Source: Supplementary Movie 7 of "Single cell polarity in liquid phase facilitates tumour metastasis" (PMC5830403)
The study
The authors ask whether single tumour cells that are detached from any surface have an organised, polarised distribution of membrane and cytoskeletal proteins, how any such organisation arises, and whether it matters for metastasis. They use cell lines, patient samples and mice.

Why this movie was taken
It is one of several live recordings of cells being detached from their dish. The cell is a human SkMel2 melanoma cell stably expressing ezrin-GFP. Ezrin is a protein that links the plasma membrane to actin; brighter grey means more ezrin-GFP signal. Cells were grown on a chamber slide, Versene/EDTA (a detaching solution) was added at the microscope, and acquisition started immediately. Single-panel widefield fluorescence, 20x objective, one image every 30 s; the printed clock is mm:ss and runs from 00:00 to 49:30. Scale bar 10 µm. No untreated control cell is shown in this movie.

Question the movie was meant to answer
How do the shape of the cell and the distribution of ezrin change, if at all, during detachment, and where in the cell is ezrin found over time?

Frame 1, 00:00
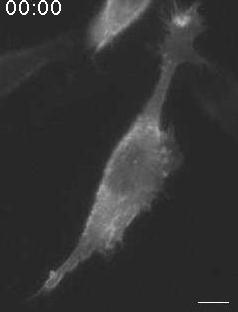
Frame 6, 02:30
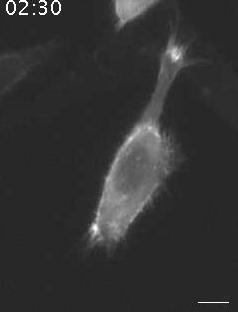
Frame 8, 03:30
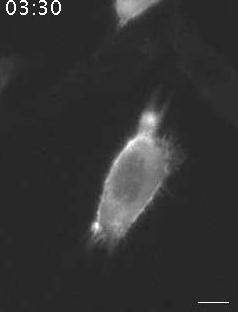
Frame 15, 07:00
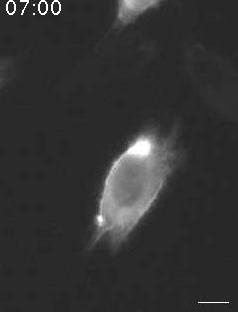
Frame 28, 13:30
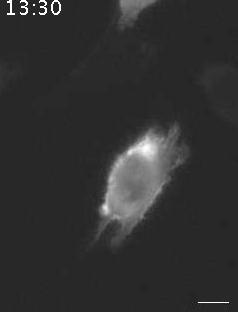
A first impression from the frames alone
The smooth flank becomes the ezrin crescent while the spiky flank becomes ezrin-poor. Seen: by 02:30-03:30 a continuous ezrin-lined margin already runs along the smooth side, while the opposite side carries spikes and ruffles. By 34:30 the thick crescent occupies that smooth side and the formerly spiky side is thin and dim. This is unexpected because ezrin is generally enriched in spikes and microvilli. Inference: the flank that keeps adhesive protrusions longest may hold less ezrin, with the earlier-freed, steeper cortex accumulating it. The final side may therefore be predictable from the first minutes, not only from the cap. Both retraction sites also border this flank, so their positions could explain it alone.

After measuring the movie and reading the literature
Ezrin crescent forms between two retraction sites
In one melanoma cell that was rounding up, the ezrin crescent formed on its smooth side, which lies between the two places where its long arms were pulled in, but neither of two sister movies shows that smoothness predicts where ezrin ends up.

The claim that flank texture predicts the ezrin side fits 1 of 3 detaching cells and is not supported by the other two. Its adhesion mechanism is untested: adhesion is not imaged in any of these movies.

A melanoma cell being lifted off its dish starts as a spindle with an arm at each end. One long side is smooth; the other carries spikes and a ruffle. The final crescent does lie on the smooth side. The smooth rim is 1.5 times brighter than the spiky rim at the first frame and 1.75 times at 34:30, in every window pair tried.

Two parts of the description need correcting. The contrast exists before the arms retract, and edge shape may explain much of it: counting light across the whole edge, the flanks differ by 1-6% at frame 1. Against this, the excess above the interior is clearly larger on the smooth side in the same frame (266 against 106 and 7), so a small early ezrin difference remains possible. Later the band excess is 21-44% at frame 21, 10-15% at frame 47, 29-43% at 34:30 and 44-61% at frame 91. Nor does the spiky flank lose ezrin; its rim brightens about 2.5-fold. It gains less. Apparent focus steps at frames 27-28 and 52-53 exaggerate some changes.

The simplest cause, in this one cell, is where the arms end. Both retract to corners of the smooth side, each collecting an ezrin spot. The upper stays as a cap; the lower moves along the smooth margin from 230° to about 190°. The paper says of this movie that several spots fuse into one pole. That spot ezrin feeds the crescent is my inference. The early line and the frame-21 excess argue for some local recruitment, and the upper knob never fully merges.

In Movie 5 the pole forms at the end where an arm retracted; the smoother upper flank is dimmer than the lower at frame 50 (58 against 80) and equal at the end (66 against 67). In Movie 8 the pole grows from a plaque bright at frame 1 and ends ruffled, while the smooth opposite flank stays dim (149 against 79). Two cells cannot exclude a weak bias.

Known biology covers the rest: ezrin rises in retracting edges, ERM proteins are activated as detaching cells round, and retracting edges leave a cortical memory in mitotic cells. What remains is modest: whether the margin between two retraction sites recruits ezrin as a bridge.

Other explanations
Rival 1, the first reader's inference (about 10%): the flank that keeps adhesive protrusions holds less ezrin, and texture predicts the side. FOR: 1 of 3 cells fits. AGAINST: 0 of 2 other detaching cells support it; the spiky rim gains ezrin; ERM activation in retractions (PMC11378911) does not require a smooth flank. Adhesion is not imaged.

Rival 2 (about 20%): the flank was already richer in ezrin before detachment, as the paper says for Movie 8. FOR: peak ratio 1.48 and excess 266 against 106 and 7 at frame 1; excess at frame 21. AGAINST: near-equal band light at frame 1 (1.01-1.06); no bright plaque like that of Movie 8 (right rim 162-171 against left 73 in frame 1).

Rival 3 (about 10%): projection, focus and clipping alone. FOR: widefield 20x, two focus-like steps, sharp against sloping edges. AGAINST: the band excess grows from frame 53 to 91, in an increasingly round cell with no abrupt step in that stretch (frame-difference list); clipping can only hide excess. Tilt of the cell is untested.

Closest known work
Nearest: PMC5830403 (source, opened). Same movie; spots from retracting arms fuse into a pole, and flank-preformed poles exist. Differs: no comparison of flanks. Left as new: only a measured description, in 1 cell, that the crescent lies on the margin between two retraction sites and that the opposite flank gains less rather than losing ezrin.

PMC10165398 (opened by keyword), cell rounding during detachment: partial adhesion loss, retraction fibres and ERM phosphorylation as interphase cells round. Differs: Accutase, no left-right asymmetry in the passages read.

PMC11378911 (opened): ezrin signal rises with Rho in retractions. Differs: attached endothelial cells, no detachment or final pole.

PMC4910015 (opened by keyword): retracting edges in mitotic rounding collect caveolin-1 and active RhoA at the base of retraction fibres. Differs: protein and mitosis.

PMC7521479 (opened by keyword): spindle movement not influenced by local adhesive cues or retraction fibres; background only.

PMC6167055 (search abstract only): ezrin enrichment on curved membranes needs a specific conformation or partner.

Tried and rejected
First polar segmentation failed and was redone. Early outside-body signal as predictor of the late rim: r = -0.45 at frame 1, -0.11 at frame 6; weak, and the retracting arms contribute. My own first reading, that the early contrast is purely edge shape and true excess only comes late, was narrowed: excess above interior is unequal at frame 1, and band excess is present at frame 21. Movies 5 and 8: some contours leak into arms or neighbours, so only the clear flank windows and the visible pole position are used. Movies 2, 6 and 15 were viewed but do not show flank history in a cell detaching from a dish.

